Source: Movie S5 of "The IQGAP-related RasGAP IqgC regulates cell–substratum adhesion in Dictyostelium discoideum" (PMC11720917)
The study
The authors use knockout and overexpressing strains, detachment and migration assays, live microscopy and biochemistry to ask what part IqgC, a RasGAP, plays in the attachment of Dictyostelium amoebae to the surface beneath them.

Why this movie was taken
It is one of a set imaging tagged IqgC in strains that lack other proteins linked to adhesion. Here a vegetative cell without paxillin B, an adaptor protein of ventral adhesion foci, expresses YFP-IqgC (yellow) and migrates randomly on glass. TIRF microscopy (penetration depth set to 100 nm) shows only fluorescence close to the ventral membrane. Single panel, one frame per second, clock in min:s from 00:00 to 03:46. Scale bar 10 µm.

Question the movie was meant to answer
How is YFP-IqgC distributed at the ventral surface of a migrating cell lacking paxillin B, and does this distribution change over time?

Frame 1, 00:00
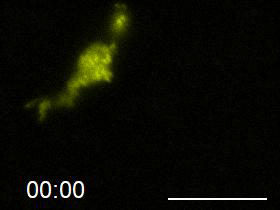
A Dictyostelium amoeba crawls by pushing out actin-driven pseudopodia, gripping the glass with its ventral membrane, and releasing that grip as the rear contracts. It lacks classical integrins; from other work, Sib membrane proteins probably act with talin and paxillin B to link the surface to the actin cortex, often at small, short-lived ventral foci. IqgC switches off RasG by speeding GTP hydrolysis, so its place at the membrane bears on where Ras signalling and adhesion might meet. The strain is uncertain: counted from the paper's two-colour wild-type movies, this file falls in the position of the rasG-null movie (S4), not the paxillin B-null one (S5). Because IqgC was not detected in the ventral foci of paxillin B knockouts (PMC12871552), whether YFP-IqgC gathers in lasting puncta also tests which strain this is.

At the start, the cell touches or closely approaches the glass unevenly. YFP-IqgC fills a broad central contact several micrometres across, which narrows into a thin, branched extension at one end, while a separate patch lies beyond the opposite end, probably a protrusion of the same cell joined by membrane arched out of TIRF range. Within the main contact the probe is mottled, with brighter clumps near one margin, rather than resolved into sharp, isolated foci. Closer membrane also looks brighter in TIRF, so these clumps could be enriched IqgC or tighter apposition. A single frame cannot yet say which end leads.

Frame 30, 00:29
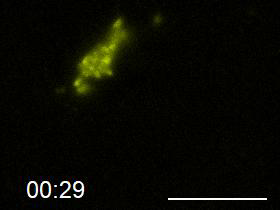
The cell is reworking its grip on the glass from both ends while its central contact stays put. The thin branched extension is gone from the evanescent field within about five seconds, too fast for gradual contact loss; it was probably a retracting tail or a failed protrusion that peeled off. Over the first ten seconds the separate patch at the opposite end joins the main contact, supporting the view that both belonged to one cell, and the joined region then narrows to an arm. From 00:21 a faint new spot lies a few micrometres beyond this arm. It drifts about 1 µm toward the cell by 00:29, as a pseudopod tip brushing the glass would and a gripping site would not. This end may lead, though the opposite end also has a small lobe that has partly separated.

A small spur on the central margin holds its position throughout, as an anchored site would. YFP-IqgC within the contact now resolves into distinct puncta over a dimmer background, as it does in the paper's wild-type cell, where such puncta are taken to be ventral adhesion foci. Membrane lifting between tight contacts could look similar.

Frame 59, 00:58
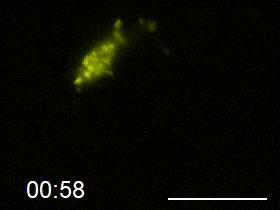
The cell is probing for new footing beyond its arm while its established contact holds and narrows. The first spot there faded within about ten seconds, consistent with a pseudopod that touched the glass without securing a grip. By 00:48 faint contacts reappear in this region, and by 00:58 they include a brighter patch and a thin streak, perhaps a filopodium or the rim of a pseudopod overhanging the glass. The arm meanwhile thins and dims, as if its membrane were lifting, so the cell body may bridge old and new contacts.

At the opposite end, the lobe rejoined the main contact within about five seconds, so its separation was a brief local lift rather than a detachment. This end then tapers to a bright point that stays put, resembling an anchored tail. The spur also holds its place but weakens. YFP-IqgC puncta rearrange within the contact; one near the tail stays at one site on the glass from about 00:41 to 00:58, long enough to suggest a real cluster, though not proof of an adhesion focus.

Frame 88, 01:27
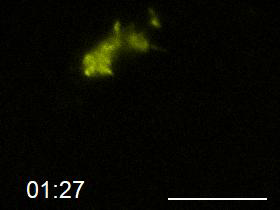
The cell is withdrawing its rear and trying to gain footing at the opposite end, which now strengthens the case for that end leading. The tapered point releases within about ten seconds, so it was anchored only temporarily, and the contact edge retreats by about 1.5 µm. Retraction then stalls at a bright YFP-IqgC punctum that stays almost fixed throughout. With the spur, which also holds and brightens again, it forms one of two rear corners with the margin drawn between them, as if cortical tension were pulling on two gripping sites. IqgC may be enriched there, but tighter apposition could contribute.

Ahead, the footing is unsteady. Contact spreads from the arm by 01:08 and fades by 01:17, then returns from about 01:19 as a broad patch that is still joined to the arm by dimmer membrane at 01:27, probably a pseudopod that lifted and is settling again. This patch is dimmer and smoother than the older contact, suggesting looser apposition or clusters not yet assembled. Small outlying contacts persist but shift, while the knob at the arm's tip holds.

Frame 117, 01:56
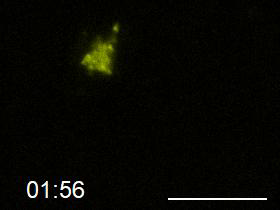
The cell abandons the footing it was building ahead and draws its grip back to the older contact. Until 01:37 the forward patch spreads and joins both the arm and the outlying contacts. It then dims largely in place and is nearly gone by 01:46, as if the pseudopod lifted off rather than being dragged back. The main contact stays bright, so bleaching is an unlikely cause. This pseudopod never acquired strong YFP-IqgC puncta, which fits a contact that did not mature, though looser apposition would also explain it. My earlier reading that this end leads is now weaker.

The arm shortens into a compact, roughly triangular contact, leaving its tip knob as a nearly isolated holdfast. At the rear, the bright corner punctum fades from about 01:46 and that corner withdraws, while the spur holds; the two anchors evidently release independently. Puncta still mark the remaining corners, including one near the arm's base. Faint spots appear on the opposite flank from 01:37, perhaps new probing, but have almost vanished by 01:56.

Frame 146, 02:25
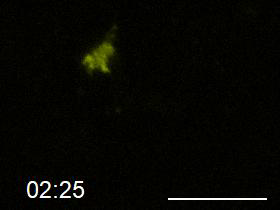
The cell makes another brief attempt to widen its footing along the arm, then shrinks its grip to a smaller contact held at its corners. By 02:01 a smooth, dim flap has spread beside the arm, probably a pseudopod settling onto the glass. By 02:10 its outer part has lifted and the remainder is continuous with the main contact, which narrows again by 02:15. Like the earlier forward patch, the flap gains no strong YFP-IqgC puncta.

The arm's tip holdfast weakens mostly between 02:01 and 02:10. A faint strand still reaches its site at 02:25, so that membrane may be peeling upward while still tethered. The two corners opposite the arm barely move, but the margin between them hollows inward, as expected if cortical tension pulls on membrane pinned at both ends. YFP-IqgC clumps persist there, whereas the punctum near the arm's base is lost. From 02:21 a very faint spot lies about 4 µm beyond these corners and keeps its place for four seconds, so it is probably a new probe already touching the glass.

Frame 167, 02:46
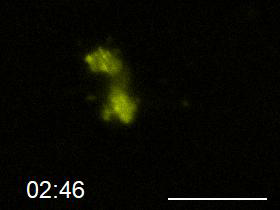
The cell now commits to a new direction, planting a large foothold on the side away from the old arm. The faint spot present since 02:21 was a real first touch: it brightens by 02:28 without moving, gains neighbours by 02:32, and these merge into an angled contact by 02:42. In the next four seconds the contact swells to about 3.5 µm across and joins the old one through a dim bridge, probably cell underside settling onto the glass. A few small touches thus preceded rapid spreading, as if a pseudopod arching overhead then came down. My earlier reading of the arm as the front and this side as the rear no longer holds.

Unlike the earlier failed patches, this foothold becomes as bright in YFP-IqgC as the old contact, though mostly diffusely, so close apposition may explain much of it. The site of the first touch, however, stays a local bright spot inside it at 02:46. The arm's strand fades, while a punctum at one old corner persists throughout, consistent with a lasting grip. Outlying spots suggest continued probing.

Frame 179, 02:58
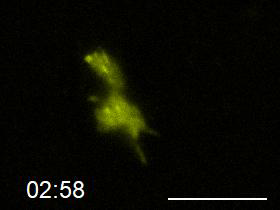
The cell consolidates its new foothold and starts moving its grip onto it. By 02:50 the bridge has become a broad, continuous contact, so the intervening underside has settled onto the glass. A blunt lobe pushes outward from the foothold until about 02:50. It then narrows as two thin processes appear by 02:54, and the longer one reaches about 3 µm by 02:58. Its tip moves outward at roughly 0.3 µm/s, which suits actin-driven filopodia better than retraction fibres left by withdrawing membrane. Meanwhile two lobes of the foothold widen and merge, probably as pseudopod membrane fills the gap between them.

The old contact and bridge narrow by 02:58, but puncta at the old corner and along its margin stay put, so the future rear remains anchored. Two YFP-IqgC puncta now stand out in the foothold, one by about 02:50 and the second by 02:56. Each lies within about 0.2 µm of one of the small touches that preceded the spreading, so clusters seem to build where the pseudopod first landed rather than anywhere in the new contact. Apposition may also simply be tightest at those two sites.

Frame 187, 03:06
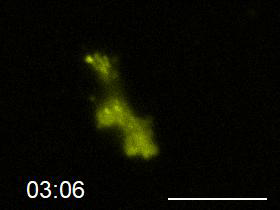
The cell turns its probing into a real advance: broad pseudopod membrane settles where the two thin processes had reached out. Both processes persist at 02:59. A compact lobe of contact forms at the base of the longer one by 03:01, then widens into the space between them. By 03:06 its blunt, scalloped edge has advanced about 2 µm, close to where the longer tip had been. That process fades before the edge arrives, so it probably lifted or shortened in part and was overtaken in part. This supports the filopodium reading, but not that filopodia guided the pseudopod.

The two YFP-IqgC puncta in the foothold stay nearly fixed on the glass as the front moves past, so they behave like anchored sites rather than cargo of the moving edge. The new front is bright but mostly diffuse, consistent with clusters forming after contact. Behind, the bridge dims and the old contact shrinks around its persistent corner punctum, as if the future rear were peeling toward its last grip.

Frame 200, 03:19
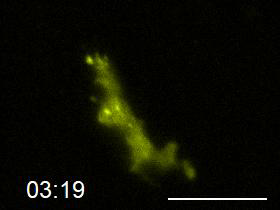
The cell keeps advancing, then swings its leading edge to one side. The broad front gains roughly 1 µm by 03:12, but by 03:15 it frays into thin processes that have mostly faded by 03:19, as if this edge were lifting or losing protrusive drive. Meanwhile a slender process at its corner gives way to an isolated touch, which grows into a patch by 03:15. Between 03:17 and 03:19 a dim flap settles between that patch and the main contact, still short of joining the patch. The cell again touches down ahead before filling in behind, as it did when the foothold formed.

The foothold's two YFP-IqgC puncta remain fixed and stand out more clearly, and a weaker punctum holds its place in the newer neck from about 03:12. This supports clusters forming after the front passes, though apposition could contribute. Behind, the bridge brightens and widens again while the corner punctum holds, so the rear peeling I inferred at 03:06 has paused or partly reversed.

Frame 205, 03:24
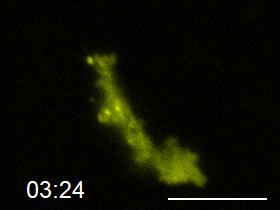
The cell commits to its turn, spreading the flap into a broad new front while abandoning the edge it was advancing before. The flap reaches the outlying patch by 03:20, completing the "touch first, fill behind" sequence, then widens and brightens to about 4 µm across by 03:24, probably as pseudopod membrane settles more closely onto the glass. The former patch becomes its leading corner and advances roughly 1 µm, while the old front's trailing corner fades by about 03:22. One pseudopod thus takes over from its neighbour, as if they competed for protrusive drive.

YFP-IqgC in this front is smooth and lacks distinct puncta, again consistent with clusters forming after contact. In the older foothold both puncta stay fixed at nearly steady brightness, even though the lobe around the outer one is shrinking, so these grips outlast the change of front. The rear corner punctum holds and a narrow strip of contact spreads beside it, so the rear is still gripping rather than following.

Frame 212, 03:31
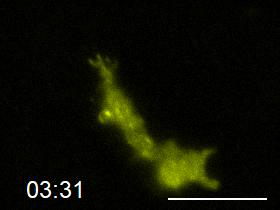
The cell is letting go of its oldest grip while its new front keeps reaching. The rear corner punctum, which had held since before the turn, dims from about 03:26 and is nearly gone by 03:31. The strip of contact beside it lifts too, leaving thin, branched strands that are probably retraction fibres still tethered to the glass. Rear release thus follows front spreading by several seconds, perhaps as cortical tension builds against a secure front, though coincidence is possible.

Ahead, the front sends out two processes, each gaining about 1.5 µm, with a hollow margin between them, so protrusion has become focused at the corners. YFP-IqgC brightens across the front's broad base but stays mostly diffuse, as if the membrane is settling closer. The junction with the older contact thins, while small clusters appear on its older side.

In the foothold the outer punctum stays bright while the inner one dims from about 03:28, so these two sites turn over independently.

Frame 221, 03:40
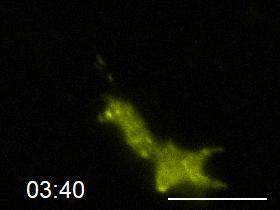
The cell completes the release of its old rear and rests its trailing edge on the newer foothold. The branched strands thin and break up between 03:31 and 03:36, as the continuous contact retreats roughly 4 µm; it then slows beside the foothold's two puncta. Two dim remnants stay fixed on the glass behind, either fragments of membrane left attached or the touching parts of a retraction fibre. The outer punctum persists while the small lobe around it dims. The inner one also loses signal but still stands out because the membrane around it dims too. Sites formed near the front thus now lie at the rear, having shifted only about 0.3 µm forward as the edge pulls up behind them, which suits grips under load.

Ahead, the two processes taper and gain roughly 1 µm each, but the hollow between them does not fill, so advance has slowed. The front's broad base dims and draws into a corner, where a YFP-IqgC clump appears by 03:38. This probably marks a maturing grip under tension, although tighter apposition could contribute.

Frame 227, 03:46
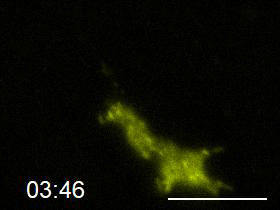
The cell ends the movie reeling in its last rear tether while its front stalls and reshapes. The two dim remnants, fixed until about 03:40, move roughly 1 µm toward the cell, mostly by 03:43, and fade, so they are more likely parts of a retraction fibre still joined to the cell than abandoned fragments. The rear puncta stay close to their sites but dim by 03:46 as the contact around them narrows, perhaps early release.

The corner clump opens into a small ring by about 03:42, then breaks up as that corner dims and draws in, so the maturing grip I proposed did not last. Membrane lifting at its centre could also produce a ring. Ahead, only the lower process gains, about 0.5 µm, while YFP-IqgC brightens near its base and a punctum marks the base of the other.

IqgC thus reaches this cell's ventral cortex and forms clusters that stay nearly fixed on the glass for over a minute. IqgC was not detected in the foci of paxillin B knockouts (PMC12871552), so this cell is probably not one. It fits a rasG-null cell better, in which case IqgC can cluster without the Ras it switches off.

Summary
A Dictyostelium amoeba moves by extending pseudopodia, gripping the glass through its ventral cortex and releasing older grips under contraction. TIRF shows YFP-IqgC only where this membrane lies close to the glass. Until about 02:25 the cell made little net progress. Its original contact held at a few corners while pseudopodia touched down and lifted off, notably at 01:08–01:17 and 01:37–01:46. From 02:21 small touches appeared on the side I had first taken for the rear. By 02:46 they had merged into a foothold joined to the old contact. Two YFP-IqgC puncta, distinct by 02:56, grew at the sites of two of these first touches and stayed nearly fixed on the glass as the front advanced. The cell turned at 03:15–03:24 by spreading a neighbouring front. The old rear punctum then faded (03:26–03:31), and the rear contact withdrew by 03:36, leaving a tether that was later drawn in. By 03:46 the foothold had become the trailing end, and the main contact had shifted by over 10 µm.

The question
The movie shows how IqgC is distributed, but probably not in a paxillin B-null cell. YFP-IqgC is spread diffusely across the ventral contact, with brighter puncta superimposed, and this pattern changes over time. New fronts are smooth (03:24), whereas older contacts carry puncta at corners and margins (01:27, 02:58). Individual puncta last from some fifteen seconds to more than a minute and a half, stay nearly fixed on the glass, and fade independently. That is close to the 1–2 min lifespan reported for ventral foci (PMC12871552). The authors describe no IqgC in the foci of paxillin B-null cells, but foci in rasG-null ones. Puncta here are about as frequent as in their wild-type cell. In the movie that file order places at S5, the contact is smooth and strong puncta are about five times scarcer. File order also places the present movie at S4. If it is the rasG-null cell, IqgC does not need RasG to reach the ventral cortex or cluster there, and this cell says nothing about the need for paxillin B. One cell per strain and no membrane or focus marker cannot show whether recruitment is normal or how far membrane apposition shapes the signal.

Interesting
First, isolated touches preceded broad spreading at 02:21–02:46 and 03:12–03:20. An arching pseudopod may test the glass before its underside settles. I am fairly sure of the sequence but not its cause. Interference reflection or side-view imaging with an actin marker would test it.

Second, the two foothold puncta arose within about 0.2 µm of two of the first touches and remained for about 80 seconds, while the early patches that lifted off never gained strong ones. First landing sites may seed lasting grips. The positions are well supported; the cause is not, because apposition may be tightest there. Two-colour TIRF with a membrane marker and paxillin B or talin, compared across many pseudopodia, would separate enrichment from apposition and show whether clustering predicts survival.

Third, the old rear punctum faded only after the new front had spread (03:24–03:31). Front traction might help trigger rear release, but this single event could be coincidence. Traction force microscopy with a Ras-activity reporter, plus myosin II inhibition, could test whether force or local Ras signalling times release.

